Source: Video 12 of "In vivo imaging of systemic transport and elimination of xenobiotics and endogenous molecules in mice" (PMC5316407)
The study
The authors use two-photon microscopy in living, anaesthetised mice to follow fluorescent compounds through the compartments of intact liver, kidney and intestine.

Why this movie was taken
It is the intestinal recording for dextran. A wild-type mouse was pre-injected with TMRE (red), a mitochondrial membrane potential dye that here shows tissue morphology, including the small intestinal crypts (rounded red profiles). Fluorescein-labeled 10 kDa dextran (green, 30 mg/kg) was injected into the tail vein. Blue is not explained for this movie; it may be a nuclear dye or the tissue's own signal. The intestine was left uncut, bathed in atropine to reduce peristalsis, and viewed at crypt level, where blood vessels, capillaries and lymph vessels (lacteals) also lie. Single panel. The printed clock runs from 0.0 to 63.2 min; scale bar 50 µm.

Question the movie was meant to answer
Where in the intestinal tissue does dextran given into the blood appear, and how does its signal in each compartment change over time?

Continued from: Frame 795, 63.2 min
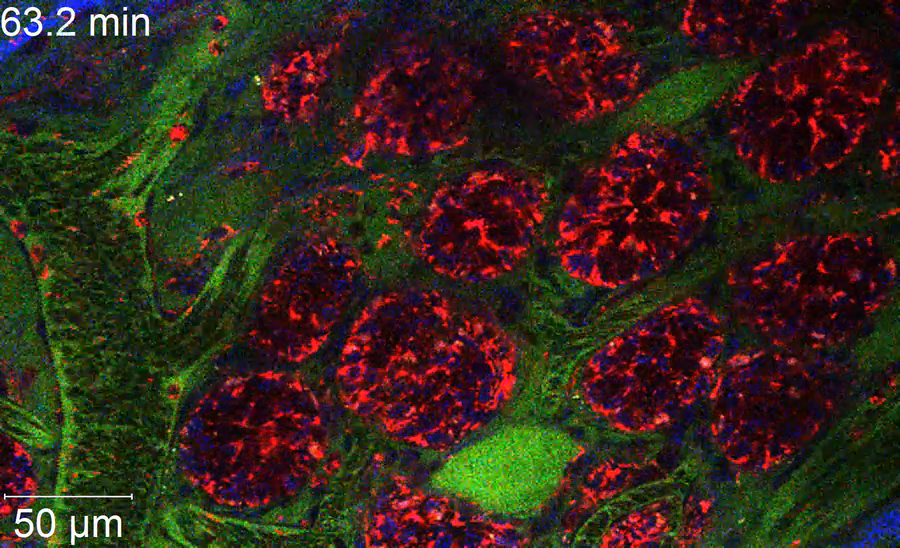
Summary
In the mouse's mucosa, leaky vessels and a tight crypt epithelium act in series. Before tracer arrives (0.0–0.5 min), crypt cells hold TMRE and blood is already flowing. At 0.6–0.7 min dextran fills the capillaries around the crypts, then the broad venules. By 1.8 min it has spread into the lamina propria, consistent with escape through fenestrated capillaries, while the crypts stay dark. The mouse gut endothelium normally passes 4 kDa tracer but retains 70 kDa (PMC9864173), and 10 kDa lies between. Plasma and interstitium approach balance by 4.5 min. The lamina propria beside the trunk peaks at about 6 min, and the fluid-filled spaces between crypts at about 10 min. All then dim, probably through renal filtration, diffusion back into blood and lymphatic drainage, none of which is seen directly. The lower space outshines most plasma from about 20 min and is still brightest at 63.2 min. Crypt TMRE does not fall, and rises slightly late, which argues for sustained mitochondrial polarisation, though focus drifts. Crypt interiors never show clear dextran. Meanwhile TMRE-loaded cells, probably leukocytes, travel along venule walls and some stop for a minute or more.

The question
The movie answers this partly. Dextran appears first in capillaries and venules (0.6–0.7 min), then in the lamina propria and the spaces between crypts (1.8–4.5 min). Plasma peaks early and falls. Tissue beside the trunk peaks near 6 min and ends at about a third to two fifths of that peak. The two spaces between crypts peak near 10 min and end at about half, so they clear more slowly than stroma. The sequence and the epithelial exclusion are clear, although narrow lumens are poorly resolved once focus drifts. Lymphatic uptake is only suggested, because no lymphatic marker or lymph flow is seen. In the study's other intestinal recording, presumed to show CLF, similar gaps between crypts also brighten after the blood. Rates are approximate: plasma and the lower space sit near the display ceiling early on, focus shifts, and the villus lumen is out of view.

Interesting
1. Leukocytes stop on the venule wall. One strongly loaded cell is held from 36.8 to 39.5 min, a TMRE-poor cell creeps about 10 µm along the branch corner from 56.7 to 58.5 min, and others are held at the end. This could be routine surveillance or activation by surgery or light. Brief arrest is fairly sure; its cause is unknown. Labelled leukocytes, faster imaging and blockade of P-selectin, which supports venular rolling (PMC4396399), or MAdCAM-1 would test it.

2. The two spaces between crypts fill later and clear more slowly than stroma, in near parallel. They may be lacteals, perhaps slowed by atropine, or poorly exchanging fluid pockets. The delay is moderately sure, its meaning is not. The lower one's greater brightness need not mean better retention. LYVE-1 or Prox1 reporter mice, photobleaching recovery and recordings without atropine would help.

3. The red-cell core in the trunk shifts sideways. A cell-poor layer lines the far wall from about 7 to 25 min, is lost until about 38 min, then returns. Changing inflow from branches with unequal haematocrit could do this. The pattern is sure, the cause is not. Labelled red cells and line scans in each branch would measure it.

